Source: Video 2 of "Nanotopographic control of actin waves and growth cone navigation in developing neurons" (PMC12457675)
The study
The authors culture primary cortical neurons from embryonic day 18 rats on flat glass or on a surface of parallel nanoridges, film actin at different ages in culture, and test how age and surface texture relate to actin dynamics in neurites (the cell's thin processes) and at their tips.

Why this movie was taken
It is the example of a neuron on nanoridges, 8 days after plating; a companion movie shows a neuron on a flat surface at 7 days. The ridges are acrylic, 750 nm high, 400 nm wide and 3.2 µm apart, coated with poly-D-lysine and laminin. They run at 68.2° to the x-axis of the image. The single grey channel is actin-GFP, delivered by a baculovirus that labels only a few cells, so unlabelled neighbours may be present but unseen. No drug treatment is stated. Spinning-disk confocal, 40x objective, one image every 2 s for 10 min; the printed clock is minutes:seconds. Scale bar 50 µm.

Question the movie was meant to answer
Where in the neuron does the actin signal change over seconds to minutes, and how do any changes move, if at all, relative to the processes and the ridges?

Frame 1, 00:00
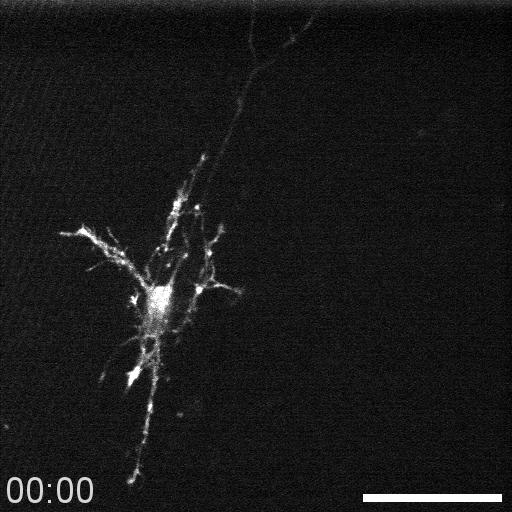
This is a young cortical neuron laid out on ridges, its cell body sending out several short, actin-rich processes, probably dendrites, and possibly one much longer, thinner one. Actin-GFP marks both actin monomers and filaments, so a bright spot means more actin or a thicker piece of cell; the bright soma is at least partly thickness. In neurons generally, filaments grow at the membrane, flow backward and are dismantled within seconds to minutes, powering filopodia and growth cones, while microtubules support the shafts. Actin patches can also flare in place or travel along neurites as waves.

Actin is now concentrated at several process tips, in a broad ending below the soma and in beads along the shafts, with fine filopodia-like side branches. The faint, forking process running far beyond the others is probably the axon, though its link to this soma is unclear. It and several shorter processes run near the ridge direction, consistent with contact guidance, but a thick process on the opposite diagonal crosses the ridges, so guidance is a bias, not a rule. One frame cannot tell stable beads from passing waves; the film will test whether actin flickers in place, shifts along the shafts or remodels the tips, and whether it follows the ridges.

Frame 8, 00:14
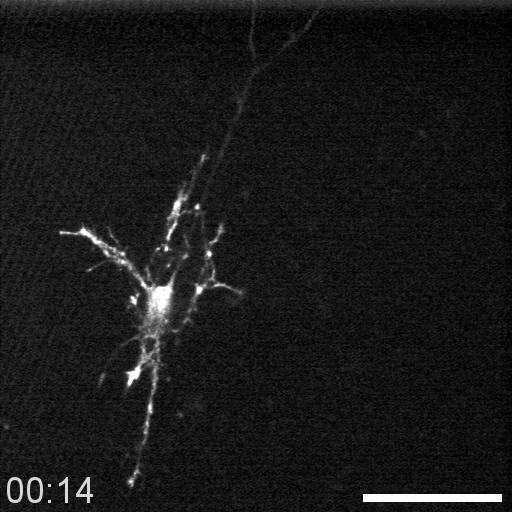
The neuron holds its actin architecture nearly steady over these 14 seconds. The bright beads along the shafts, the broad ending below the soma and the actin-rich tips keep their places, and the filopodia-like side branches neither clearly grow nor retract. Small brightness differences at the tips and along the faint long process are no larger than the frame-to-frame flicker, so I would not call them actin flares.

A steady pattern need not mean idle filaments. In dendritic spines of other neurons, most actin exchanges within about a minute while the structure stays put, because assembly and disassembly balance. Actin-GFP shows only the net amount, so such turnover would be invisible here.

The beads are therefore not fast-moving packets, but slow waves remain possible: those described in other neurons travel a few micrometres per minute, less than a micrometre in this interval. Any link between actin motion and the ridges needs minutes to show.

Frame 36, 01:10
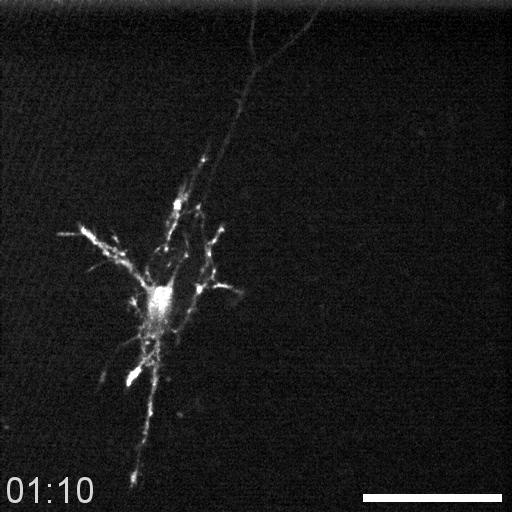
The neuron is now remodelling its actin locally, at protrusions and endings, while its overall layout holds. The broad ending below the soma drew in its small side points and became a smoother, compact club, most of the change coming in the second half of the interval. Its filaments have probably been regrouped by disassembly of the small protrusions and perhaps myosin contraction, though this signal cannot show either.

On the thick diagonal process, a fine side filopodium kinked and then shortened by a few micrometres, leaving a brighter spot near its base. That fits filopodial retraction, in which tip assembly falls behind rearward flow, though it may partly have tilted out of focus. At the long lower process, the brightest tip actin now sits about 2 µm nearer the soma.

Halfway along that same process, the large shaft bead stretches the other way, its actin edging roughly 1 µm outward as its original centre dims. Most other beads stay put. This slow shift runs roughly along the ridges, but along the process too, and it is too short to call a wave.

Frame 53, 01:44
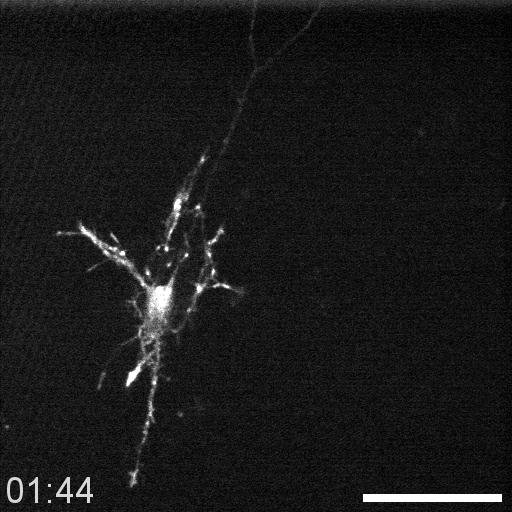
The neuron keeps its layout and redistributes actin among small sites, some gaining while others lose. On the thick diagonal process, the spot near the shortened filopodium brightens early and stays bright, and another bead builds up near where this process meets the soma. Meanwhile the star-shaped protrusion on the soma's flank gradually dims to a thin, forked remnant. These opposite changes argue against a uniform focus or bleaching effect.

Probably each site runs its own balance of filament assembly and disassembly. Whether the spot by the shortened filopodium is actin it left behind or fresh assembly cannot be told.

New protrusions also appear. Where the shaft bead of the long lower process had stretched outward, a side filopodium about 3 µm long now leaves the shaft and slants toward the tip, so the actin gathered there may have helped to build it. The tip of the thick process also carries a short spike.

The club holds its tip position and the long lower process its length, so the earlier rounding has largely paused. The gaining spots brighten in place rather than moving along shafts or ridges.

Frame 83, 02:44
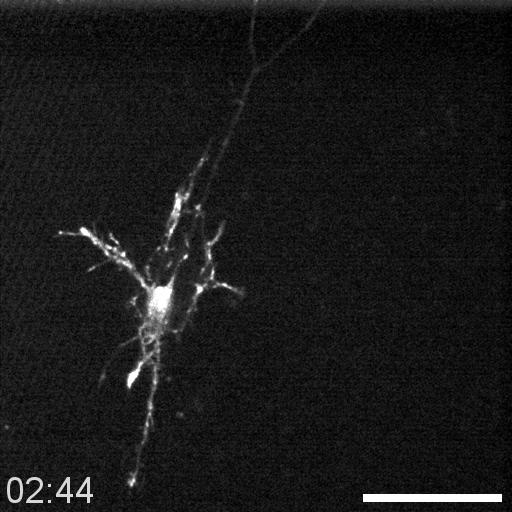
The neuron pulls in one protrusion while lengthening another, and several bright sites give up actin. On the thick diagonal process, the terminal spike first lengthens by about 1 µm, then withdraws by 2–3 µm within about 20 seconds, leaving a compact tip, while the side filopodium at this tip keeps its length. Tip assembly falling behind retrograde flow could produce this; actin-GFP cannot separate flow from disassembly.

The bead that had built up near this process's base fades to a faint remnant, so that gain was transient, lasting about a minute. The spot beside the shortened filopodium and the soma stay about as bright, so the fading is local rather than a focus change.

The branched process beside the soma loses the bright spot at one tip as that branch starts to extend, by about 1 µm. Its concentrated actin has probably spread along the growing end.

The club narrows without advancing. The long lower process moves its brightest tip actin back outward by about 2 µm, undoing the earlier inward shift. Tip actin therefore moves both on a process crossing the ridges and on one lying near them.

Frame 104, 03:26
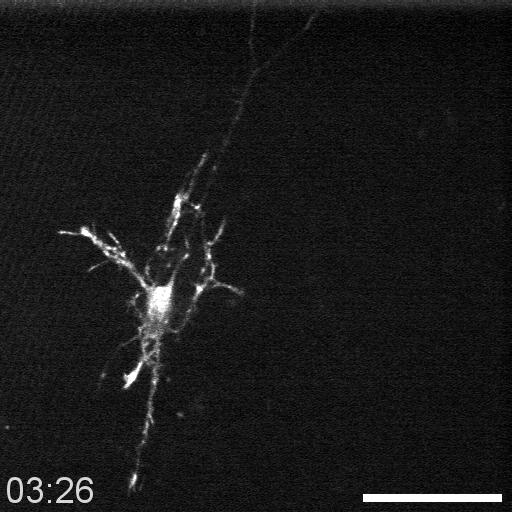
The neuron is re-forming small protrusions at sites it had recently simplified, so its actin remodelling is reversible over a minute or two. From about the middle of the interval, the smooth club below the soma broadens again near its end and puts out a small side point, without clearly advancing. On the soma's flank, the thin remnant of the star-shaped protrusion spreads into a more obvious curved fork. These sites probably shifted back toward net filament assembly, though membrane tilting into focus could contribute.

At the long lower process, the tip sends fine prongs about 2 µm farther out while its densest actin slips back toward the soma, as if filopodial probing and rearward flow run together. On the thick diagonal process, the compact tip holds its place, while a hooked side filopodium straightens.

On the faint long process, a new actin spot appears from about 03:10, although the soma and much of this process look slightly dimmer. It has no visible source along the shaft, so local assembly is the simplest reading. The remaining changes are local too, and no wave is seen leaving this spot.

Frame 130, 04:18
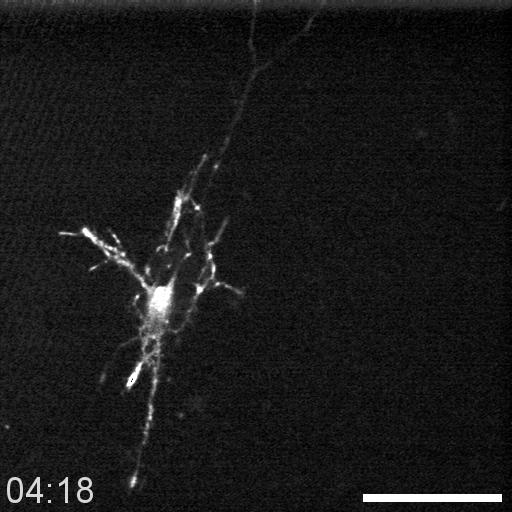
The neuron again withdraws small protrusions and gathers actin into compact endings, undoing much of what it had just re-formed. The club below the soma gradually loses its side point and slims into a smooth rod, while its far end hardly moves. The detector has clipped the club's signal since the start, so its actin could rise or fall unseen. On the soma's flank, the fork simplifies to a single curved hook with a brighter end. At the long lower process, the fine prongs draw back by about 2 µm into a compact spot, reversing their recent extension.

Probably these sites alternate between net filament assembly, which pushes out probing protrusions, and retrograde flow or disassembly, which removes them. A full smooth-to-pointed-to-smooth cycle at the club has taken about three minutes.

The faint long process does the opposite at its new spot, which keeps brightening without moving, a sustained flare of net assembly. The thick diagonal process loses short spikes near its tip, though its longer side filopodia persist. This ridge-crossing process therefore simplifies like those along the ridges.

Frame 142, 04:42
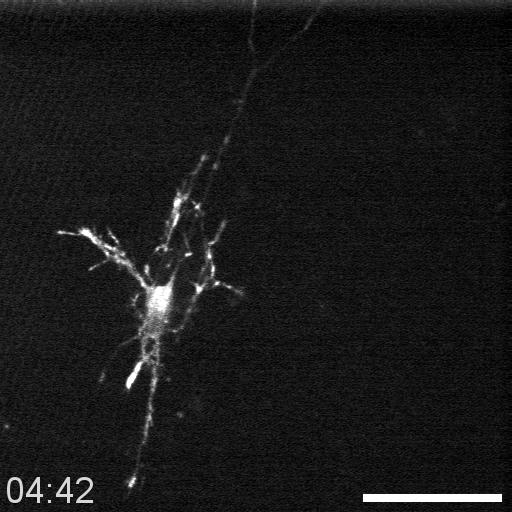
The neuron mostly pauses its remodelling over these 24 seconds, keeping the compact endings it had just formed. The club below the soma stays smooth and intensely bright throughout, with its tip in place. This persistence makes a real local concentration of actin, or a thicker ending, more likely than a single sharp frame, although saturation hides any further gain. Probably assembly and disassembly are near balance here, or the filaments are stably bundled; net actin-GFP signal cannot distinguish these.

On the soma's flank, the hook dims and looks broken by the end, continuing its simplification, though such a thin protrusion may be tilting out of focus. A bead beside the upper process goes the other way, gaining short points late in the interval, perhaps new filopodia.

The thick ridge-crossing process and the long lower tip hold their positions. The neuron again shows asynchronous local changes, with no actin travelling along shafts or ridges.

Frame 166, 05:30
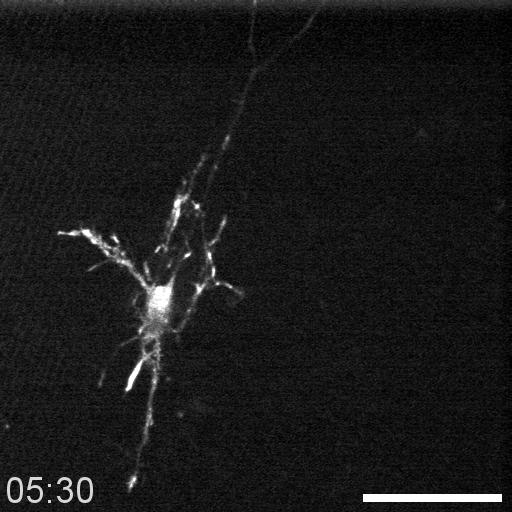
The neuron resumes remodelling after its pause, and the club below the soma changes shape without losing its dense actin. Over the second half of the interval it draws out into a slimmer, tapered rod, its neck lengthening toward the process base while its tip moves out by only about 1 µm. Filaments are probably being bundled or realigned along its axis, close to the ridge direction. Saturation hides whether total actin changed.

On the thick ridge-crossing process, a side filopodium shortens by about 2 µm into a compact bright spot, again consistent with retraction leaving actin near its base. The filopodium at that process's tip instead thickens late without lengthening, so neighbouring protrusions behave independently.

On the faint long process, the actin spot that had flared earlier brightens again briefly, then fades, while a second spot about 11 µm farther from the soma steadily builds up. The two are bright together and each stays near its place, so this looks like separate local assembly rather than one packet moving outward.

The bead beside the upper process keeps a single short stub, and the flank hook keeps fading.

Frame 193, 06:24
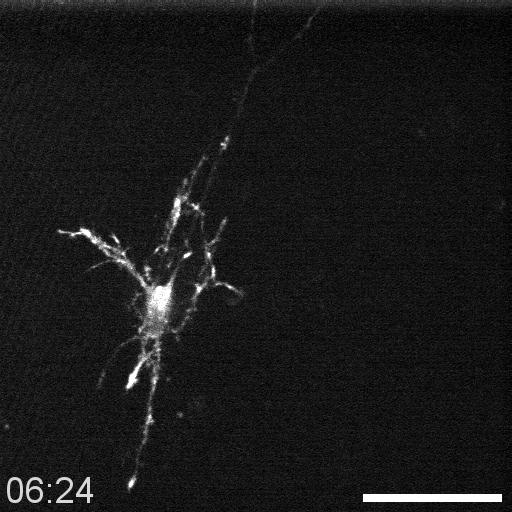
The neuron turns the club below the soma from a slim rod back into a broad, pointed ending. Within about 20 seconds its far end widens and puts out side points, and it then stays arrowhead-shaped while the neck thins and the tip draws back by about 1 µm. Filaments probably splay into small protrusions at the end as bundling loosens in the neck. This second smooth-to-pointed change shows the ending repeatedly reorganising.

On the faint long process, the growing spot extends toward the soma, and from about 05:45 a second spot brightens beside it, 2–3 µm away, soon overtaking it. The earlier flare nearer the soma fades out. Probably each is local assembly, since nothing is seen arriving along the shaft.

Halfway along the long lower process, shaft actin condenses from about 05:50 into a compact patch bearing a short side filopodium. Actin waves in young hippocampal neurons also carry protrusions beside the shaft (PMC5741660), but this patch has barely moved yet.

The filopodium at the ridge-crossing process's tip slims again, so its thickening was transient.

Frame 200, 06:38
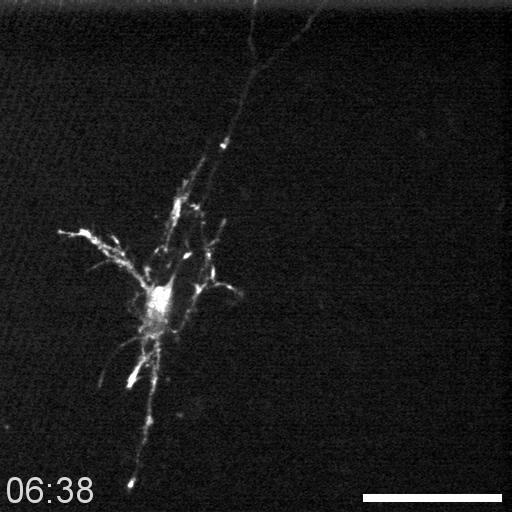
The neuron largely holds its layout over these 14 seconds, with modest local redistribution of actin. On the faint long process, the pair of spots becomes unequal because the one nearer the soma gains strongly, becoming compact and bright, while its outer neighbour stays about as bright as before. Each spot keeps its place, and the gain has no matching loss next to it, so local assembly is more likely than a packet moving inward.

The club below the soma keeps its tip in place as its side points become less distinct, so the arrowhead starts to slim again. Small protrusions there are probably being withdrawn or rebundled.

The bead beside the upper process dims slightly and loses its starlike outline, probably through net disassembly. The patch halfway along the long lower process folds its short side filopodium into a rounder, brighter clump without clear travel. The ridge-crossing process and the long lower process hold their lengths.

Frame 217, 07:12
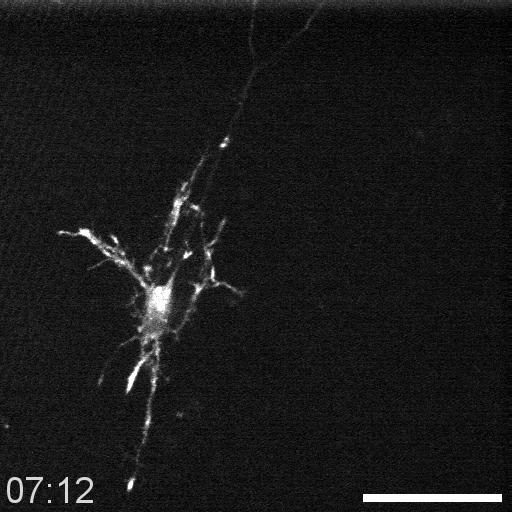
The neuron rebundles the club below the soma into a slim, tapered rod, completing the change that had just begun. The side points disappear in the first half of the interval, and the tip creeps out by about 1.5 µm along the ridge direction. Probably the small protrusions are withdrawn or zippered into one filament bundle while tip assembly outpaces rearward flow. The advance slightly more than recovers the tip's earlier retreat.

Halfway along the long lower process, the actin patch elongates and shifts outward by about 1 µm, while beads elsewhere on the same shaft stay put and the tip barely moves. This is wave-like: filaments may be assembling at the patch's outer side and dismantling behind it, though sliding of its small protrusions along the shaft could look similar.

Near the base of the thick ridge-crossing process, a bead gains a little actin in place. The spot on the soma's upper side sprouts a short point, perhaps a new filopodium. On the faint long process, both spots stay where they were, with the outer one slightly brighter, which strengthens the case for local flaring there.

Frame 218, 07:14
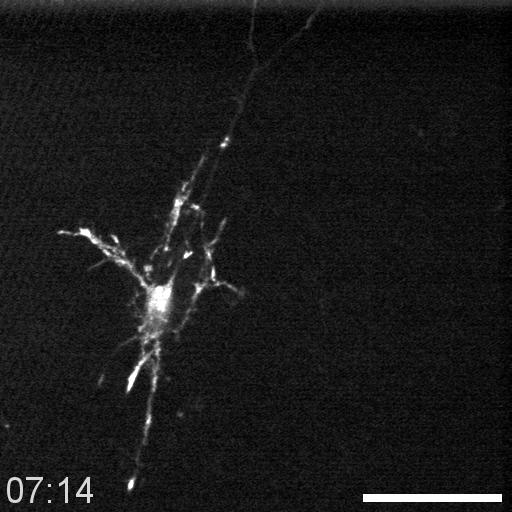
The neuron does not visibly remodel its actin in these 2 seconds, a single imaging step. The club below the soma remains a slim, tapered rod, both spots on the faint long process keep their places, and the ridge-crossing process and long lower process keep their tips and side filopodia. The thin curved process beside the club looks slightly fainter and parts of the faint long process slightly clearer, but these differences are within frame-to-frame flicker.

This stillness is expected even if filaments are moving. Retrograde flow in other neuronal growth cones runs at a few micrometres per minute, so 2 seconds would carry actin only about 0.1–0.2 µm, well below what can be resolved here. The slow outward shift just seen in the lower process would cover even less. The interval therefore rules out abrupt, large jumps of actin along these processes, but it cannot test slower flow or waves, or any relation to the ridges.

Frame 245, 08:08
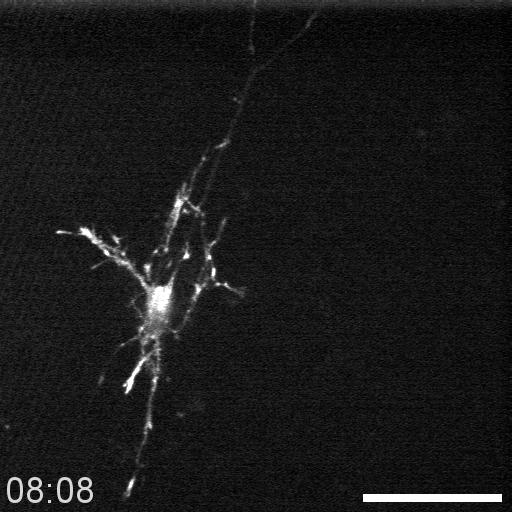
The neuron shifts its endings back toward probing. The club below the soma starts as a tapered rod, broadens from about the middle of the interval, then splits into a small fork while the neck thins and the tip hardly advances. The long lower process stretches its compact tip into a tapered point about 2 µm farther out, mostly in the first half minute and roughly along the ridges. Probably bundles splay and filaments assemble outward at both sites.

On the faint long process, the inner of the paired spots puts out a filopodium from about 07:24, about 3 µm long and aimed at the end of the upper process, while both spots dim. Actin stored in the spot may be feeding it. A fainter continuation may bridge the remaining gap by the end. The spots are thus a flare lasting minutes, not stable beads.

The patch halfway along the long lower process creeps slightly farther outward and re-forms a short side filopodium. The lone spot above the soma extends a short point, and the flank hook becomes slightly clearer. The ridge-crossing process keeps its length.

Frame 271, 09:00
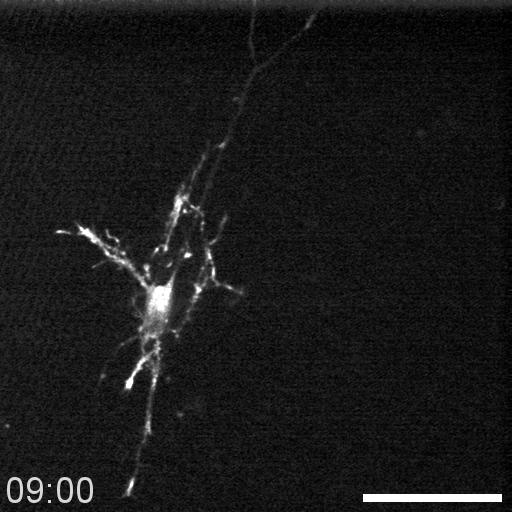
The neuron again withdraws the club's protrusions while extending filopodia elsewhere. The club below the soma loses its fork within about 10 seconds, then slims until its actin is concentrated in a small terminal knob, with the tip about 1 µm nearer the soma. Probably the splayed filaments are rebundled or dismantled.

On the thick ridge-crossing process, a short side stub lengthens into a filopodium about 5 µm long, then bends into a hook by the end. The long lower tip splays into a small fan of fine points, like a tiny growth cone, and the patch on its shaft moves outward by nearly 1 µm more.

A second patch is now moving, on the branch of the process beside the soma that crosses the ridges almost at right angles. It travels outward by nearly 2 µm, at about 1.5 µm per minute, while the bead at the branch base stays put. Actin can therefore move along a process without following the ridges.

On the faint long process, the filopodium from the inner spot shortens, leaving a gap beside the upper process, which ends in a thin free point.

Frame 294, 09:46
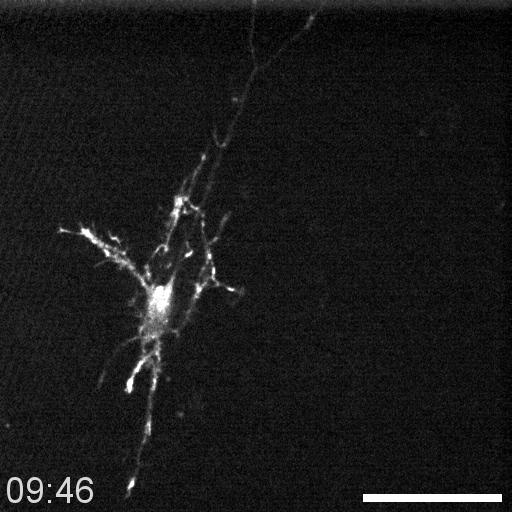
The neuron moves protrusive activity from one process to its neighbour. The upper process withdraws its thin free point by roughly 5 µm, leaving a small bright spot at its end. On the faint long process, the old flare site bears a short stub that, at about 09:20, becomes a curved filopodium 8–9 µm long, then starts to shorten. Actin in the spot may have fed it, but gaining about 5 µm in some 6 seconds is faster than filopodia usually grow, so part of it probably swung into focus.

On the thick ridge-crossing process, the hooked filopodium shortens late, so its extension lasted only about a minute. The club below the soma broadens its knob into a slightly bent ending with little net advance.

On the branch that crosses the ridges, the moving patch slows and brightens short of the tip, as if filaments were accumulating there. The long lower process first sends a fine point about 1 µm farther out, then gathers its tip actin back into a compact spot. The patch on its shaft no longer advances clearly.

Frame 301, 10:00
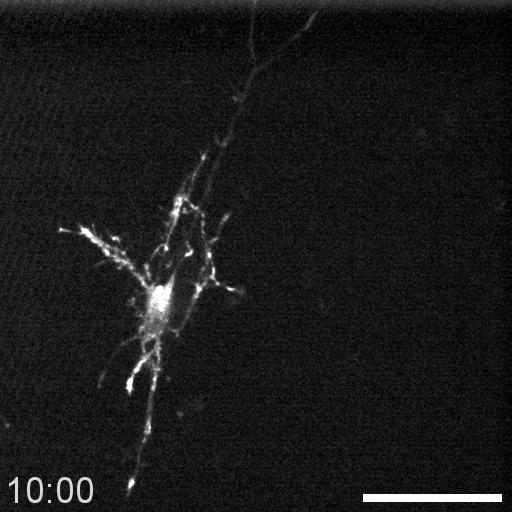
The neuron ends the film by withdrawing fine protrusions while its layout holds. On the faint long process, the recently formed curved filopodium shortens by roughly 2 µm without its base moving, so it too was short-lived. On the thick ridge-crossing process, the hooked filopodium contracts further into a compact spot. Probably tip assembly has fallen behind retrograde flow or disassembly at both, although tilting out of focus could add to the shortening. The club below the soma narrows its knob slightly with no clear advance, and the long lower tip draws in slightly.

Over ten minutes, this neuron's actin changes were mostly local and asynchronous: filopodia and endings cycled over one to a few minutes, and most shaft spots flared in place. Two patches were exceptions, drifting outward by 2–3 µm at about 1–1.5 µm per minute. One followed the long lower process, near the ridge direction, and the other a branch crossing the ridges, so in this cell the process axis set the path. They resemble slow, short-range actin waves; any ridge effect on their number or speed needs many cells and the flat surface.

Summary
The neuron keeps a stable arrangement of processes while remodelling actin at tips, side filopodia and shaft spots. Probably each site balances filament assembly against retrograde flow and disassembly; actin-GFP shows only the net result. The ending below the soma goes from spiky (00:00) to a smooth club (by 01:10), sprouts a side point (03:26), then becomes a dense rod (05:30), an arrowhead (06:24) and a rod again (07:12). It forks (08:08) and ends knobbed, with only 1–2 µm net advance. The long lower tip probes in and out by about 2 µm, and one branch beside the soma lengthens by about 4–5 µm from about 02:00, mostly before 05:30. On the thick ridge-crossing process, filopodia shorten, and a new one of about 5 µm grays in around 09:00, then shortens by 10:00. On the faint long process, probably the axon, one spot flares in place (03:10–05:50); another pair about 10 µm farther out builds from about 05:00, fades after 07:30 and gives rise to two filopodia. A patch on the long lower process drifts outward from 05:50 to 08:50, and one on a ridge-crossing branch from about 07:50. Sites change out of step while soma brightness stays steady, arguing against bleaching or focus drift as the main cause.

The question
Largely answered for this cell. Actin changes most at process endings and side filopodia, and at some shaft spots, over tens of seconds to minutes; almost nothing changes in one 2 s step. Most shaft spots flare in place, and tips shift 1–2 µm in and out. Two patches move outward by 2–3 µm: about 1.1 µm per minute on the long lower process, roughly along the ridges, and about 1.5 µm per minute on a branch nearly perpendicular to them. Movement therefore follows the process axis and does not require ridge alignment. Whether ridges change how often or how fast actin moves needs many cells and the flat-surface comparison.

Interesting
1. On the faint long process, an actin flare (from about 05:00) precedes a short filopodium at the same place (07:24) and a longer, curved one (09:20). In sensory axons, transient actin patches are platforms for filopodia, the first step in branching (PMC8899016). The earlier flare nearer the soma produced none that is visible. Moderately sure of the sequence, unsure of cause. Test: count filopodia at flared versus quiet sites, then inhibit Arp2/3.

2. The moving patches could be small actin waves. Waves in 1–2-day hippocampal neurons travel outward at 2–3 µm per minute with protrusions beside the shaft (PMC5741660); these are slower, cover only 2–3 µm, and the lower one bears a side filopodium. Confident of the movement, since neighbouring beads stay still; unsure whether it is a wave or sliding protrusions. Test: photobleach part of a patch, and film longer with a membrane marker.

3. The club stays actin-dense while switching between pointed and smooth shapes. This could be a stalled growth cone cycling between bundled and splayed filaments. Confident of the shape changes, not the mechanism, and saturation hides total actin. Test: lower exposure, a membrane marker, and myosin II or fascin inhibition.

